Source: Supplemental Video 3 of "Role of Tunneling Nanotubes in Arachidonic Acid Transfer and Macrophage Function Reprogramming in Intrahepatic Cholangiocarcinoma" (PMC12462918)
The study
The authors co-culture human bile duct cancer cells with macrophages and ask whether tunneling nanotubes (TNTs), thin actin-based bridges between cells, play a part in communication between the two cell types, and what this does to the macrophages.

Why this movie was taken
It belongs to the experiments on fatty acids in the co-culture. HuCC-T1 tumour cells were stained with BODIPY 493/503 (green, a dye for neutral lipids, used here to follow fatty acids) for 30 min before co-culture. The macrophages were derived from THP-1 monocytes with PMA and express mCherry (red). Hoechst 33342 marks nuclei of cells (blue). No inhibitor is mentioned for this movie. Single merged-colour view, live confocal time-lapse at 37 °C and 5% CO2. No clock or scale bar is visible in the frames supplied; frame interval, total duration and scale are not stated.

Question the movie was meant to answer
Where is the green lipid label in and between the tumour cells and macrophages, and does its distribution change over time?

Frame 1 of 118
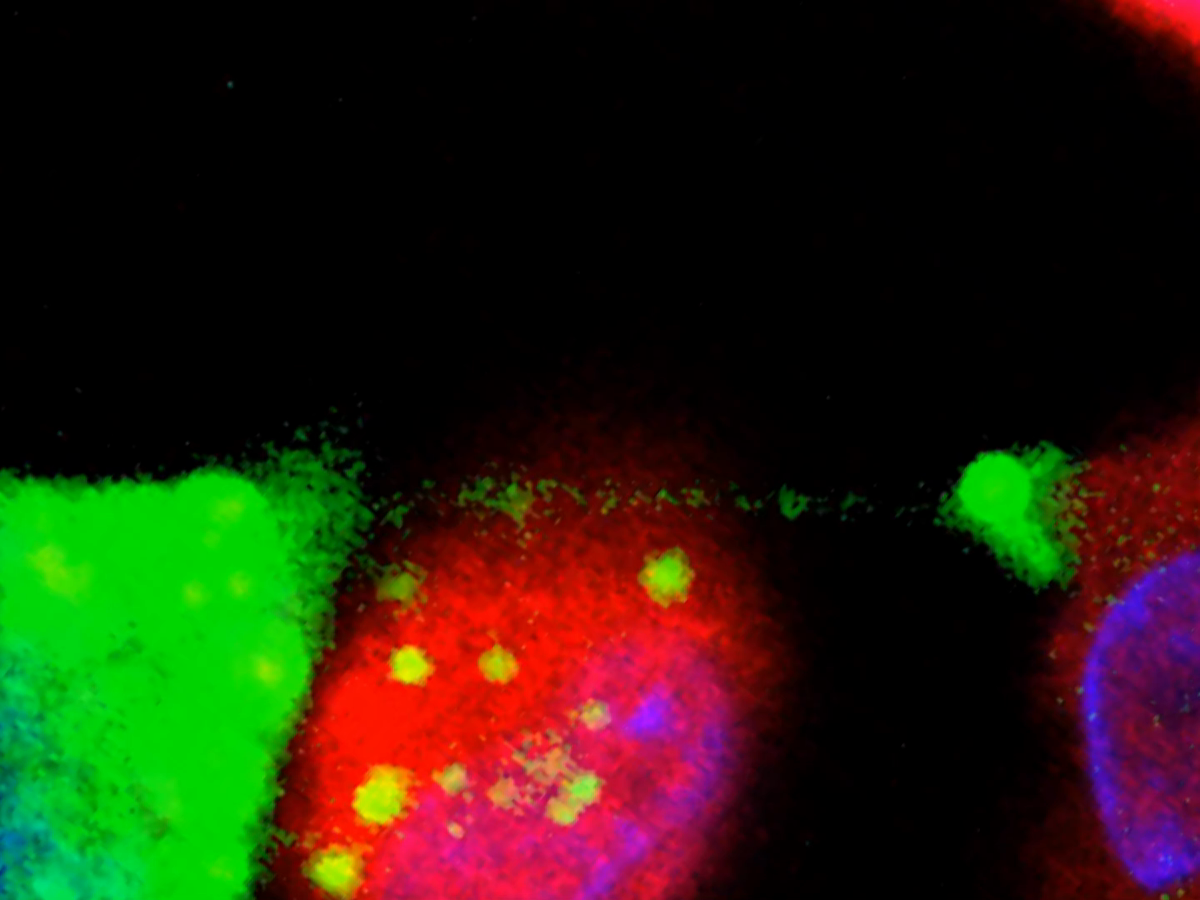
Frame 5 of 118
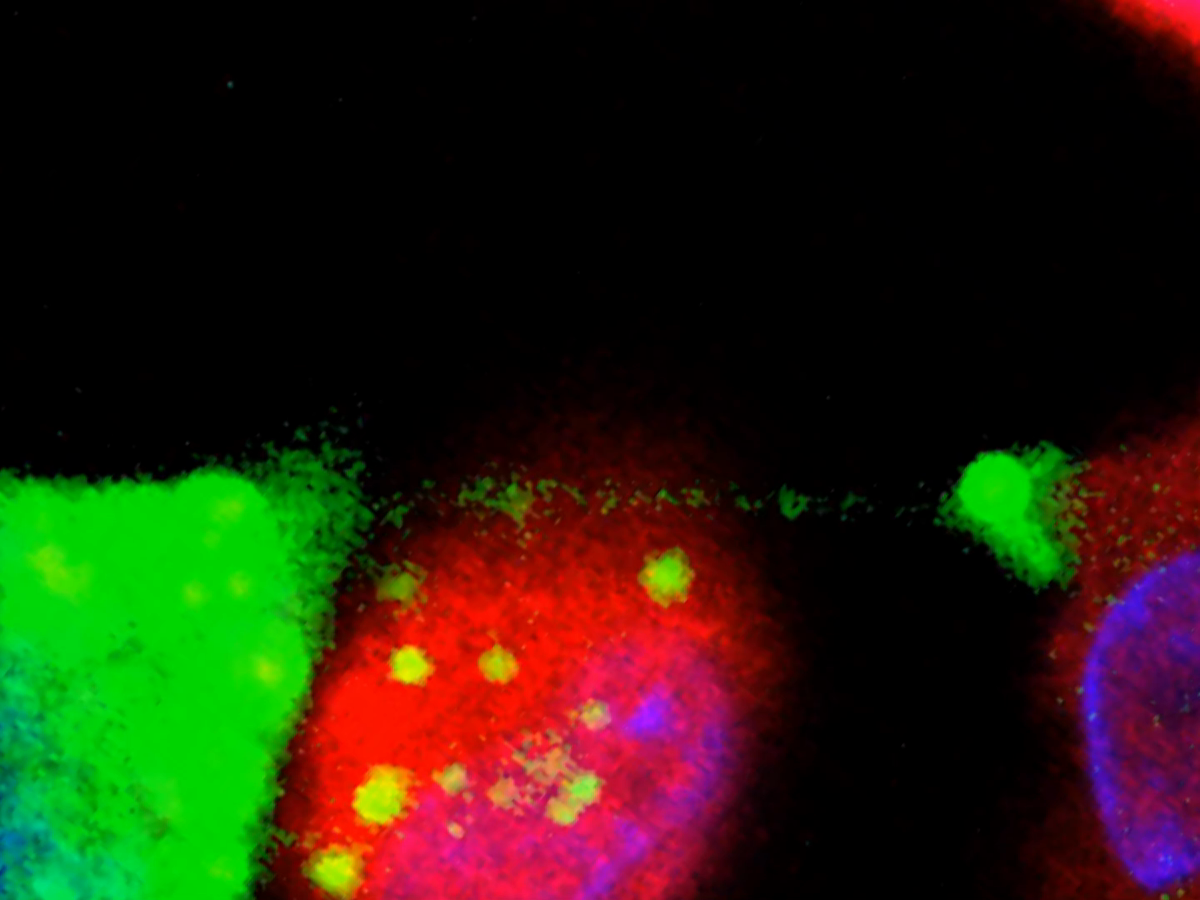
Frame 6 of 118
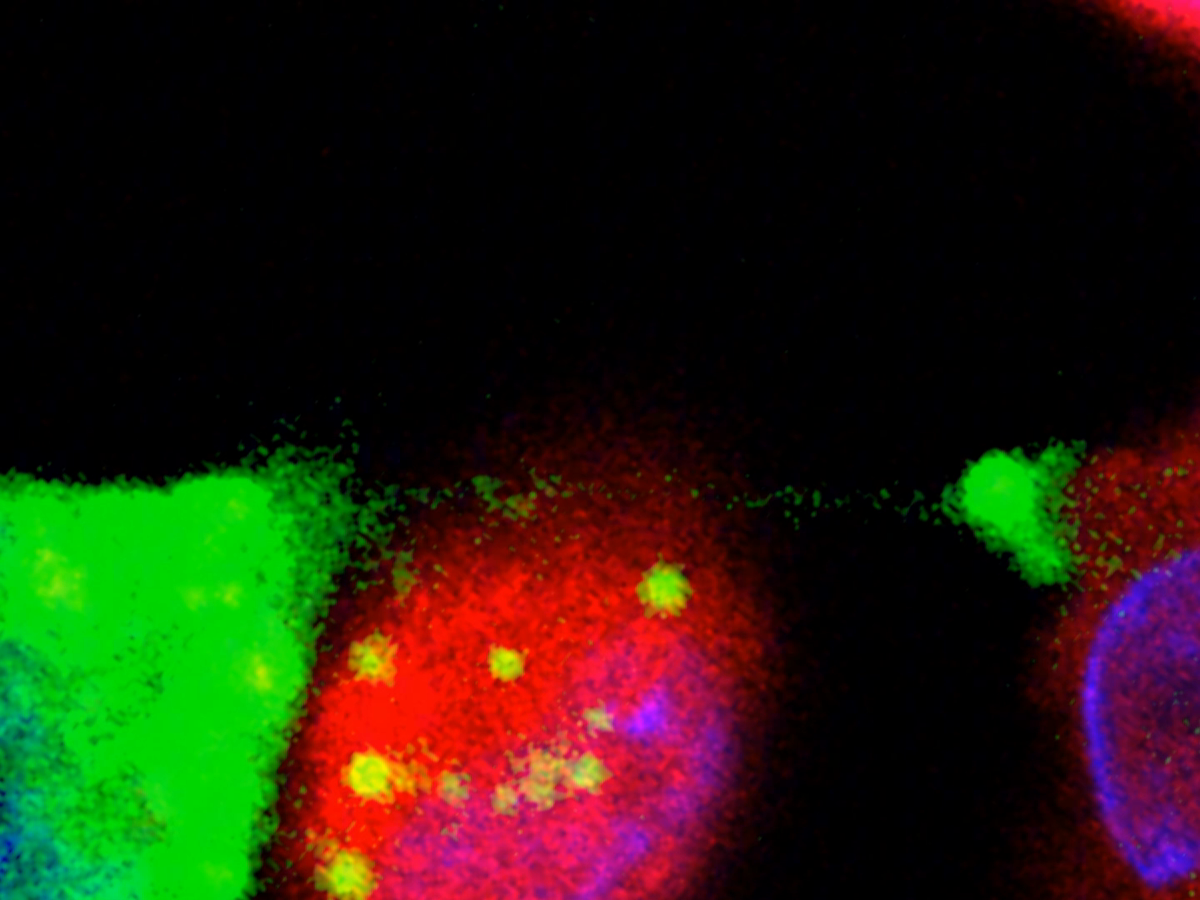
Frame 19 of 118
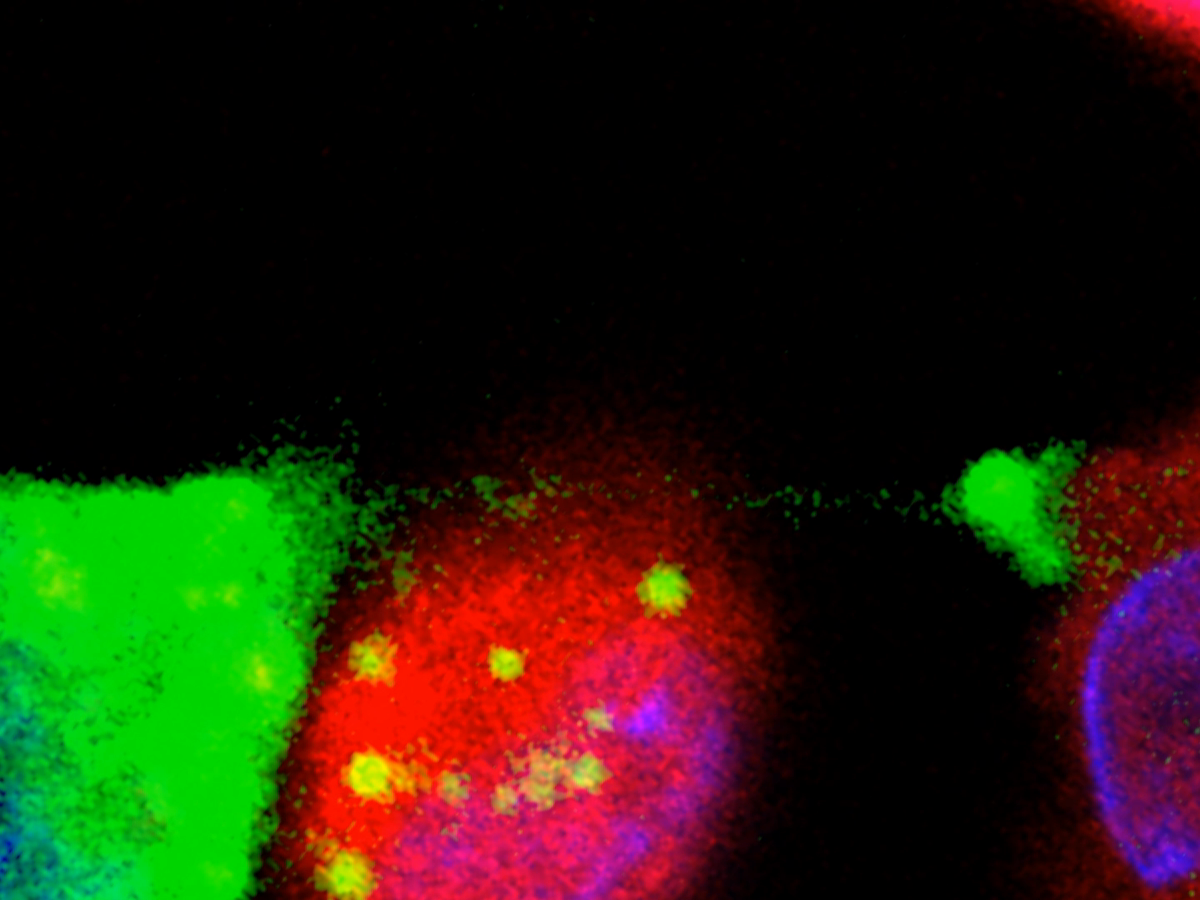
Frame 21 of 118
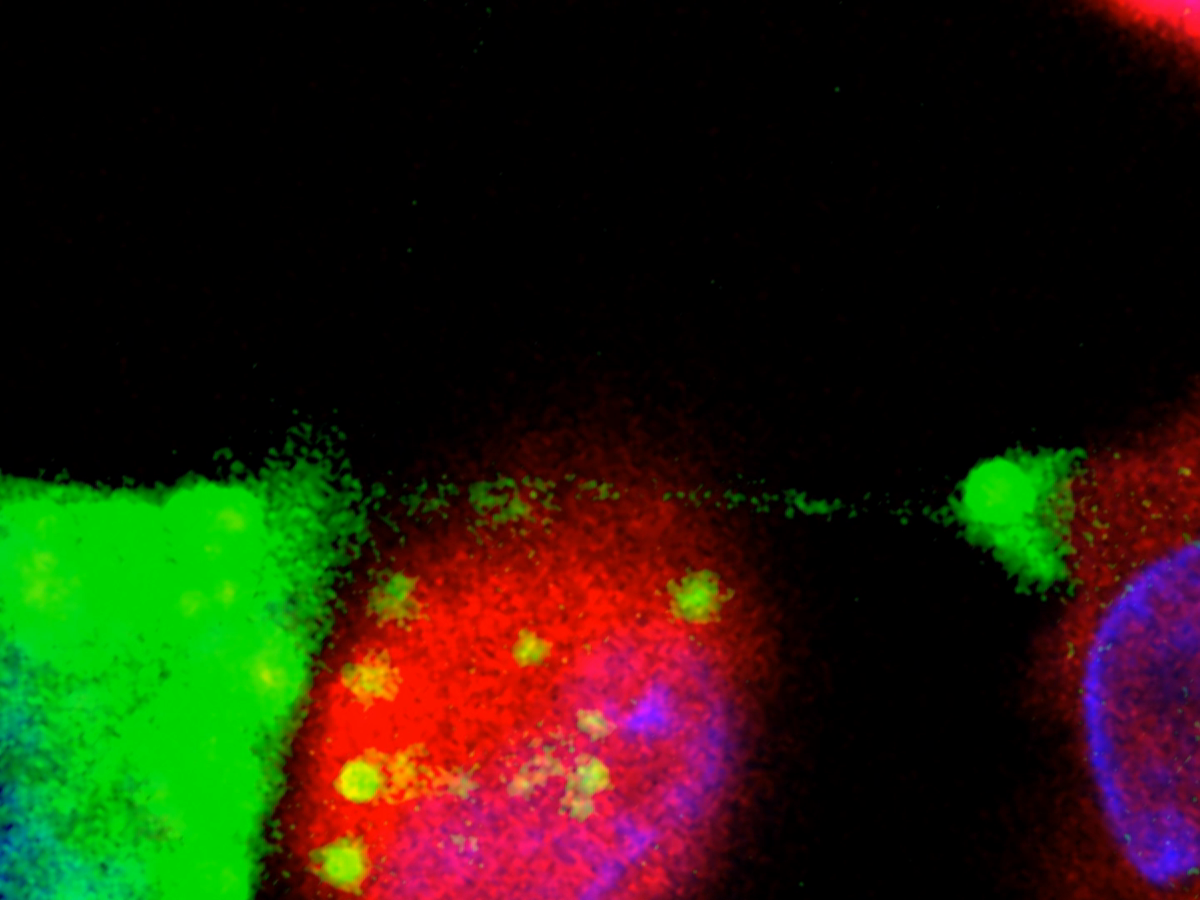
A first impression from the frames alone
Labelled material on the strand ends nearer the tumour cell, opposite to the expected delivery direction. Seen: the strand keeps its course through all nine distinct time points. Its dense gap patch lies in the open gap at frames 1 and 21, but hugs the near macrophage's far edge at frames 81, 96 and 111-117, while the stretch toward the rounded body becomes sparser. Known: TNT cargo can travel both ways, and actin-based protrusions show retrograde flow. Inference: cargo may be returning toward the tumour cell, or the tube may be reeled in, so the strand may not work as a one-way donor-to-macrophage conduit. The patch breaks up at frame 81 and sampling is sparse, so its identity is not secure.

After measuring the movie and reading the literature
Lipid patch on bridge ends nearer tumour cell
In the one movie offered as proof that fat travels from a cancer cell to a macrophage along a thin bridge, the clearest labelled patch ends about 55 pixels nearer the cancer cell, but nine images of one bridge cannot tell a steady return flow from aimless wandering.

What cannot be shown comes first. Nine images of one strand do not establish a steady flow toward the tumour cell: only 5 of 8 steps of the patch go that way, and an unbiased wandering patch would give this net shift often enough (p=0.17-0.46). No actin, membrane, depth or bleaching data exist to test a cause.

What is seen is still worth stating. A thin strand leaves the corner of a lipid-stained bile duct cancer cell, passes a nearby macrophage and ends at a bright rounded body on a second one. The 118 frames contain nine distinct images, about 22 seconds apart judging by Fig 5S. The brightest patch in the open gap lies at 791-805 px in the first three images and 736-746 px in the last three, 55 px nearer the tumour cell overall. The stretch beside the near macrophage shifts the same way more slowly, and leaving out any image keeps both signs. So the first reader's main observation holds; the added claim that the distal stretch empties holds for one segment and not the next.

Stage drift is excluded. The bulb moves inward at about 2 px per image against 7-10 for the patch, so reeling in the whole strand is not enough, though the near macrophage's edge also recedes 18 px. A slight focus change is possible. Rearward membrane or cargo flow coupled to actin is my leading explanation at about 40%, with wandering close behind at 35%. The apparent speed, 0.6-0.9 um/min, is below that measured on actin protrusions elsewhere.

The paper does not report this displacement. Its Fig 5S arrows advance to the second macrophage about ten times faster and the opposite way. A search for fast outward tracks found none of significance (p=0.27), although a patch-bright blob placed on the arrow path was detected 40 of 40 times. A dimmer or faster packet remains possible: outward scored slightly above inward, and the arrow points were marginally brighter than usual (p=0.086). In the companion DiO movie the middle bulge is stationary, so the drift repeats in 0 of 3 movies. Fig 6 supports transfer at population level, which this finding does not touch.

Lipid droplets moving both ways in nanotubes are already published. What remains is a modest caution: this movie by itself does not demonstrate one-way delivery, and it does not demonstrate return flow either.

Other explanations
(1) Unbiased wandering, including back-and-forth transport caught at 22 s intervals, or patches appearing and fading in place (about 35%). For: 5 of 8 steps, sign-flip p=0.17-0.46; two peaks at images 6-7. Against: ordering rho -0.92; same sign in two stretches, though these share one strand. 
(2) Focus change on a tilted strand (about 15%). For: bulb area 6346 to 5283 px, near-macrophage red 209 to 190 and edge recession 18 px. Against: steady strand width, haze and nuclear sharpness; two well-separated patches shift together. Cannot be settled without z-data. 
(3) Whole strand reeled in or pulled with the cells (about 10%). For: bulb and macrophage edge also shift inward; relative to that edge p=0.46. Against: patch outruns the bulb 4-5 fold. 
(4) The authors' outward packet: for a packet as bright as the patch, unlikely. A fast scan at 60-140 px per image finds no significant outward track (p=0.27); a patch-bright blob injected on the Fig 5S arrow path was detected 40 of 40 times. Against this exclusion: outward scored slightly higher than inward (2.69 v 2.16), and label at the arrow points was slightly raised (z 0.52, p=0.086), so a dim or very fast packet remains possible.

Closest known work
Nearest opened: PMC4476149 (passage read): lipid droplets move along endothelial nanotubes in both directions; same cargo class, other cells. PMC2518865 (passages): particles and actin move toward the cell body on protrusions at 2.2 and 2.5 um/min; no lipid, faster. PMC10711657 (passages): rearward flow in pulled nanotubes; no lipid cargo. PMC7600949 (passages): macrophage-to-cancer-cell nanoparticle transfer, citing both-way movement. PMC5180355 (opened, no matching passage). PMC13578765, PMC3302868, PMC11011538: abstracts only. Left as new: only the setting, one tumour-macrophage strand whose brightest gap patch ended nearer the donor in a movie presented as outward delivery.

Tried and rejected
First kymograph followed a wrong line; discarded. The red line in a check is drawn offset above the strand on purpose. Whole-field drift rejected. Rigid pull-in not favoured (bulb speed) but not fully excluded once the macrophage edge is subtracted (p=0.46). Claim of steady directed flow withdrawn after the sign-flip test. Fast outward packet of patch brightness not found, with a positive control. Video 2 peaks at 690-750 and 760-810 px hit the window edges and were not used. Focus simulation, faster sampling, bleaching and actin label: not possible from this file.

